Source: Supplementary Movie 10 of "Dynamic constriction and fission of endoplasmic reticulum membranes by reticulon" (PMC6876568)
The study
The authors ask how the Drosophila reticulon Rtnl1, an ER membrane protein, affects the shape and organisation of the ER, using fly tissues, cultured mammalian cells and purified protein in lipid nanotubes.

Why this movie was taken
It is one of three live recordings (Movies 9 to 11) of ER branches in COS-7 cells overexpressing Rtnl1. The spread-out tubular ER of these cells lets single branches be followed. Live imaging of ER dynamics was done about 12 h after transfection, by epifluorescence at 37 °C with a 150× objective. The ER marker is not stated for this file; it is probably mCHERRY-KDEL, which labels the ER lumen. There is a single grey panel, apparently with inverted contrast (dark = more fluorescence). It was taken at 10 frames per second; the printed clock runs from 0.0 to 4.1 s over 42 frames. A scale bar is drawn but its length is not given for this movie. No untreated control cell is shown.

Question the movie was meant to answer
How do ER branches in a cell overexpressing Rtnl1 behave over a few seconds, in shape, position and connections?

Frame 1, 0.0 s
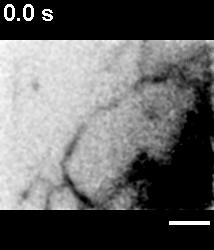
The peripheral ER of this COS-7 cell is one membrane system enclosing a continuous lumen, drawn out into tubules that normally join at three-way junctions. In such cells, motors and growing microtubule tips pull tubules out, and atlastin fuses them into a network. Reticulons insert hairpins into the cytosolic leaflet and favour high curvature; the experiment asks what excess Rtnl1 does to single branches: whether they stay continuous, narrow, move, retract or break.

At the start, a long branch enters the view beside the dense ER, probably the thicker region nearer the cell centre and probably its source, and arches through sparse periphery back toward it. Near its sharpest bend it meets a thinner side branch, probably at a three-way junction. If the marker is luminal KDEL, signal roughly reports lumen volume, and this lumen is uneven: the stretch near the base is well filled, the signal fades beyond the bend to a faint thread, and a well-filled segment reappears near the dense ER on the far side. The faint intervals could be constricted tubule, gaps between separate pieces, or membrane out of focus; one frame cannot decide. A small isolated spot in the outer periphery may be a detached ER fragment or a tubule seen end-on. Without a control cell, none of this can yet be assigned to Rtnl1.

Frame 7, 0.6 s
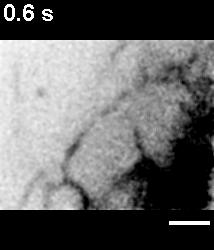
The ER branch persists as an arch while its filling changes within tenths of a second. At 0.1 s the middle of the arch loses all detectable signal, yet by 0.2 s a faint line is back. The stretch beyond the bend thins to a thread with a small bead near 0.3 s, then refills, and a thin line spans the arch at 0.6 s, while the well-filled segment on the far side loses its distinct form. So quick a return favours a narrow, poorly filled tubule over lasting breaks, though a focus shift could also blank a stretch. If the marker is luminal, its contents are probably being redistributed by local constriction, which excess Rtnl1 could promote; without a control, that is a guess.

Meanwhile, the dense ER shows a short process pointing toward the arch: a nub at 0.2 s, an elongated strand by 0.3 s, still present at 0.6 s. It gains several tubule widths in a tenth of a second, probably too fast for a motor or microtubule tip to pull, so an existing tubule filling or swinging into focus is likelier than new extension. No junction with the arch is resolved. The isolated peripheral spot persists and drifts slightly.

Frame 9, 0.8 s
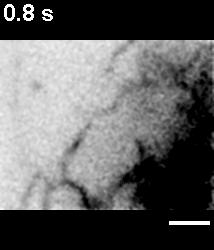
The long ER branch keeps its arched path and stays continuous, although its lumen is unevenly filled. At 0.7 s a filled segment beyond the bend and a small bead farther on are joined by a thin line; at 0.8 s signal is concentrated in a short swelling just past the bend, and the thin line still runs on from it toward the dense ER. If the marker is luminal, local narrowing is probably displacing contents into the wider parts without parting the membrane. The base stays sharply filled, so defocus of the whole field is unlikely, though the far stretch could tilt out of focus. A tubule this thin may be closer to scission, but nothing here shows a break.

The short process from the dense ER shortens as its tip moves back toward its base, which fits retraction or loss of filling from its tip; it makes no visible junction with the arch. The isolated peripheral spot moves again without a visible connection, making a mobile ER fragment somewhat more plausible.

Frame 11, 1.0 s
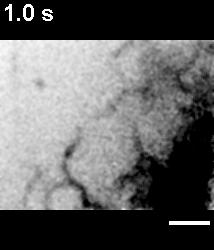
The long ER branch is still one continuous thin line at 0.9 s, then dims along its far stretch by 1.0 s while contents collect on the side nearer its base. By 1.0 s the swelling past the bend has shifted toward the bend and become more compact, the bend itself is better filled, and a short thin tail leads into a wider faint interval, where a weak trace can just be followed. If the marker is luminal, a constriction beyond the swelling could be pushing contents baseward, and the far stretch is draining rather than clearly cut. The side branch still meets the arch near the bend.

The short process from the dense ER, which seemed to shorten at 0.8 s, is longer but fainter at 1.0 s, so it fluctuates in length or filling rather than simply withdrawing. It still makes no clear junction.

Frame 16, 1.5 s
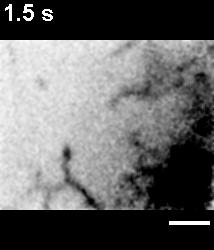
The long ER branch parts between 1.1 and 1.2 s, and both ends recoil, which is best explained by scission of a tubule under tension. At 1.1 s a faint thread still links the near arm's swelling to a well-defined far arm. At 1.2 s the middle of the thread is gone, leaving a short tail on each side. By 1.5 s the far arm has drawn back toward the dense ER, and the near arm has lost its tail, swung away from the gap to stand upright and rounded into a blunt bulb, so the visible gap has roughly doubled. An undetectably thin, empty tubule could still link the arms, but emptying alone would not readily swing and round the near arm. If the marker is luminal, contents probably collect in a closed end as membrane tension draws the tail in. The near arm stays filled and joined to its side branch, so the change is local.

The short process from the dense ER fills strongly at 1.1 s, shortens through 1.4 s, and by 1.5 s is reduced to a small bead and faint signal. Retraction, breakage with a remnant, or loss of focus could explain this. Excess Rtnl1 might favour such constriction and breakage, but without a control that remains a guess.

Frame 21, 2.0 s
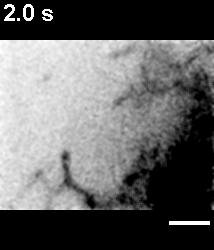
The long ER branch stays parted, which strengthens the case for scission. No link has been visible since 1.1 s, now about 0.9 s, whereas the arch's one earlier blank, at 0.1 s, refilled within a tenth of a second. A very thin, empty tubule still cannot be excluded.

The near arm shortens only slightly, by about an eighth since 1.5 s, and keeps its blunt end. Its bulb is compact on a narrower neck at 1.7 s, but by 2.0 s the neck is better filled and the bulb less distinct. If the marker is luminal, contents are probably spreading back into a stub that remains open to the network. Slow withdrawal after the first recoil suggests that most tension has been released, or that the stub is held by its side-branch junction, clearest at 1.8 s, or by the cytoskeleton.

The far arm fades at 1.8 s and returns, still ending short of the gap. The remnant of the short process becomes indistinguishable from the dense ER by 1.7 s, favouring retraction, though defocus is possible.

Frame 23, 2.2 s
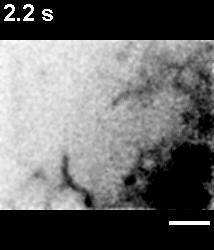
The two ER arms remain parted 1.1 s after the last bridge, and the near stub loses its bulb as it begins to shorten faster, by about a seventh in 0.2 s. At 2.1 s its tip is still slightly swollen; by 2.2 s the stub is almost evenly filled from its base and tapers to a narrow end. If the marker is luminal, its contents have probably evened out along a tubule still open to the network, continuing the spreading seen at 2.0 s. The stub still bends at its side branch, so that junction may be helping to hold it. The far arm's free end stays in place, with no sign of regrowth or refusion.

The spot beyond the side branch is compact at 2.1 s but has faint extensions at 2.2 s, so it may be a junction of dim tubules rather than a free fragment. The dense ER loses signal along its upper margin within 0.1 s, which could be real rearrangement or a focus shift.

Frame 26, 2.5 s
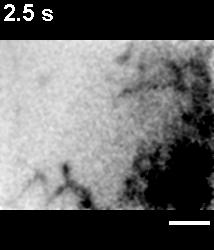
The severed near arm of the ER branch keeps withdrawing toward its three-way junction, losing about a quarter of the stub beyond that junction, all by 2.4 s. Its tip gathers into a small bead at 2.4 s and a compact, filled end on a narrower neck at 2.5 s, so the even filling at 2.2 s was temporary. The side branch, faint until 2.4 s, then fills into a clear Y with the stub. If the marker is luminal, contents are probably passing from the shrinking stub or the base through the junction into it, which suggests the lumen there is open; the side branch settling into focus would look similar.

The far arm becomes beaded, and its tip fades or draws back slightly at 2.5 s. No bridge has returned for 1.4 s, so scission remains the better reading. The spot beyond the side branch now resolves into the apex of two dim tubules, so it was probably a bend or junction, not a free fragment.

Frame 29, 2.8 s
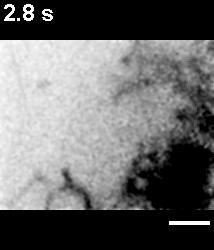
The cut-off stub of the ER branch keeps drawing in toward its three-way junction, but more slowly: it loses perhaps another quarter of its length, mostly by 2.7 s. Its contents still shift faster than its length changes. The tip is a bead on a pale neck at 2.7 s and refills toward the junction by 2.8 s, so this neck was a passing constriction, not a second break.

The swelling near the branch's base evens out, while the side branch goes from nearly straight to curved, so base and side branch now form a smooth arch under the stub. The surviving tubules are probably settling into a new balance of tension around a junction that holds. The side branch also dims at 2.8 s, through lower filling or focus.

The far arm stays beaded, but its faint tip again reaches about as far as before, so the slight draw-back at 2.5 s was probably only fading. No bridge has returned for 1.7 s. The nearby dense ER loses definition, through rearrangement or defocus.

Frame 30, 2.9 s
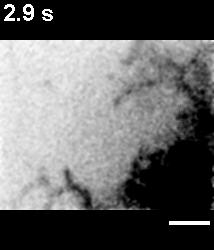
The cut stub of the ER branch stops shortening over this tenth of a second. Its tip loses the bead and tapers while keeping its reach, as at 2.2 s. If the marker is luminal, contents have probably spread back toward the junction, so the end swelling again looks transient. The side branch is faint close to the junction and its curve is less distinct. This could be local narrowing or defocus; detachment cannot be claimed from one frame.

The far arm, beaded at 2.8 s, becomes a more continuous, better-defined strand with a clear free end, so the beads were probably uneven filling or focus rather than separate fragments. It still points across the gap without a bridge, now for 1.8 s.

The dense ER gains signal along its margin, and a pale gap within it mostly closes. Sheets or packed tubules may have moved into that space, but because the far arm sharpens at the same moment, a small focus change is as likely.

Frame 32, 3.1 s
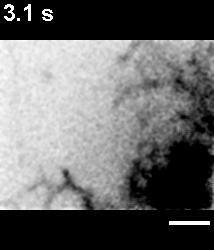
The three-way junction holding the cut ER stub is intact. The side branch, too faint beside the junction at 2.9 s to judge, is continuous with the stub again at 3.0 and 3.1 s, so its dimming was probably poor filling or focus rather than detachment. The stub barely changes length, and a small bead returns to its tip by 3.1 s. If the marker is luminal, contents are still moving in and out of the closed end while retraction has nearly stopped, which fits a tubule close to tension balance on a stable junction.

The far arm fills near its inner part at 3.0 s, then dims by 3.1 s, but its free end stays put and no bridge has formed for 2.0 s. Neither end shows regrowth or refusion.

The dense ER reopens pale gaps along its margin, so the closure at 2.9 s did not last. Sheets or packed tubules may be rearranging, though shifting focus could contribute.

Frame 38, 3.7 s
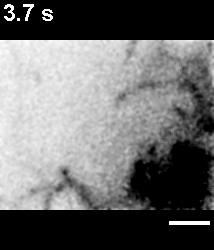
The two cut ER ends still do not rejoin, now 2.6 s after the last bridge, and each behaves like a closed tip that keeps shifting its contents. The near stub keeps its length. Its tip rounds into a bead by 3.3 s and sits on a pale neck at 3.4-3.5 s, but this neck refills by 3.7 s, so if the marker is luminal it was again a passing constriction and no second break followed.

The far arm's tip gathers into a small bead from about 3.3 s but holds its reach, with no measurable retraction. The arm itself often fills along most of its length, so it probably remains open to the network.

Beside the stub, the apex formed by the dim tubules flattens, and from about 3.2 s these tubules line up with the side branch and seem to meet it. They appeared to touch in the same way at 1.5-1.6 s, so this may be overlap or an existing contact as easily as a new junction. The isolated spot wanders back outward with no visible connection, as a small free fragment or vesicle would.

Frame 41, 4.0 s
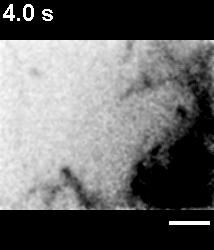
The two cut ER ends stay apart, now 2.9 s after the last bridge, while their contents keep shifting without clear growth or retraction. The near stub holds its reach, and by 4.0 s it forms a filled, straight rod with its base, with no neck left between them. The side branch still forms a smooth arch with the base at 3.8 s, then turns patchy and blurred by 4.0 s. Earlier dimming there reversed, so poor filling or defocus is likelier than detachment, and the possible contact with the dim tubules remains unproven.

The far arm loses its tip bead and fills farther back, probably as luminal contents redistribute; its faint tip keeps about the same reach.

The dense ER abruptly fills much of its upper pale margin at 4.0 s. Sheets or packed tubules may have spread there, but a 0.1 s change could also reflect focus. The isolated spot, still detached, fills again from 3.9 s.

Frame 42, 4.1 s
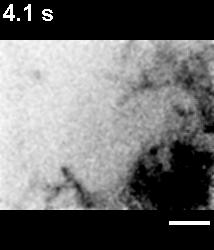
The movie ends with the ER branch still in two parts, 3.0 s after the last bridge, and neither end shows clear regrowth or refusion. The side branch, patchy at 4.0 s, again meets the near stub in a clear Y, so the three-way junction survived and that change was poor filling or defocus. The stub keeps its reach, but its even rod gives way to a filled tip above a slightly paler stretch. If the marker is luminal, contents are still shifting along an open, closed-ended tubule. The far arm turns patchy toward its tip without measurable retraction.

The dense ER loses the margin it filled at 4.0 s, so that was probably a focus change or brief fluctuation, not lasting sheet spread.

Overall, repeated thinning, abrupt lasting separation, recoil of both ends and later retraction of one fit scission under tension. Excess Rtnl1 could promote this through its curvature, but one cell without a control cannot show that it did.

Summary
The peripheral ER is a continuous membrane network whose tubules are held under tension between junctions and cytoskeletal attachments. Reticulons such as Rtnl1 favour its high curvature.

At 0.0 s, a long unevenly filled branch arches beside the dense ER and meets a side branch at a three-way junction. Up to 1.1 s its far stretch thins to beads and threads, with one complete blank at 0.1 s that refills within a tenth of a second; it is most continuous at 0.7-0.9 s. If the marker is luminal, local constrictions are probably displacing contents. Between 1.1 and 1.2 s the branch separates into two arms, and no bridge returns by 4.1 s.

Both ends recoil by 1.5 s: the far arm draws back, and the near arm swings upright and rounds into a bulb. The near stub then shortens slowly until 2.0 s and about twice as fast until 2.7 s, losing over half its length beyond the junction since 1.5 s, and holds from 2.8 s. Its three-way junction survives, with necks and tip beads appearing and resolving. The far arm largely keeps its reach after the first recoil. A short process from the dense ER also appears at 0.2-0.3 s and is lost by 1.7 s.

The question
The movie answers the question partly. In this Rtnl1-overexpressing cell, the long branch repeatedly narrows or empties (0.1-1.0 s), parts (1.1-1.2 s), stays parted for about 3 s and retracts on one side (mainly 2.0-2.7 s), while its three-way junction persists (clear at 2.5, 3.1 and 4.1 s). The recoil of both ends, the blunt bulb at 1.5 s and the later shortening are the best evidence for scission, since mere emptying or defocus would not readily produce all three. A very thin, empty tubule could still have linked the arms early on. The paper's caption presents the movie as an example of branch scission, and its two companion recordings of Rtnl1-overexpressing cells also show branches parting and withdrawing. In other work, mammalian ER tubules rarely break mid-tubule, free ends tend to retract, and too much of another reticulon, Rtn4a, fragments the ER (PMC5021524). With one cell, no control and an unconfirmed marker, this movie alone cannot show that Rtnl1 caused the break.

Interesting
The near stub retracts in steps: a quick recoil, a slow phase for about 0.5 s, a faster phase from 2.0 s, then a stop. It may have stayed tethered by an unseen thread or a microtubule contact until release. The change of pace is fairly clear; its cause is a guess. Imaging membrane and microtubules together, or cutting tubules by laser in control and Rtnl1 cells, would test it.

Necks and beads come and go on the stub (2.5-3.7 s) without a second break. Constriction alone may not suffice for scission, which may also need high tension or enough local Rtnl1. I am moderately sure the necks are real, though focus contributes; whether pinching moves the contents is less sure, since modelling finds that tubule pinching drives too little flow to explain measured luminal transport (PMC11643642). Fast imaging of tagged Rtnl1 with membrane and luminal markers would show whether Rtnl1 gathers at necks that break.

The two ends do not refuse within 3.0 s, while the gap widens about threefold. They may lie too far apart for atlastin to act, or excess Rtnl1 may hinder fusion. The absence is clear but brief, so the reason is uncertain. Longer recordings comparing refusion with and without Rtnl1, and with added atlastin, would separate these.

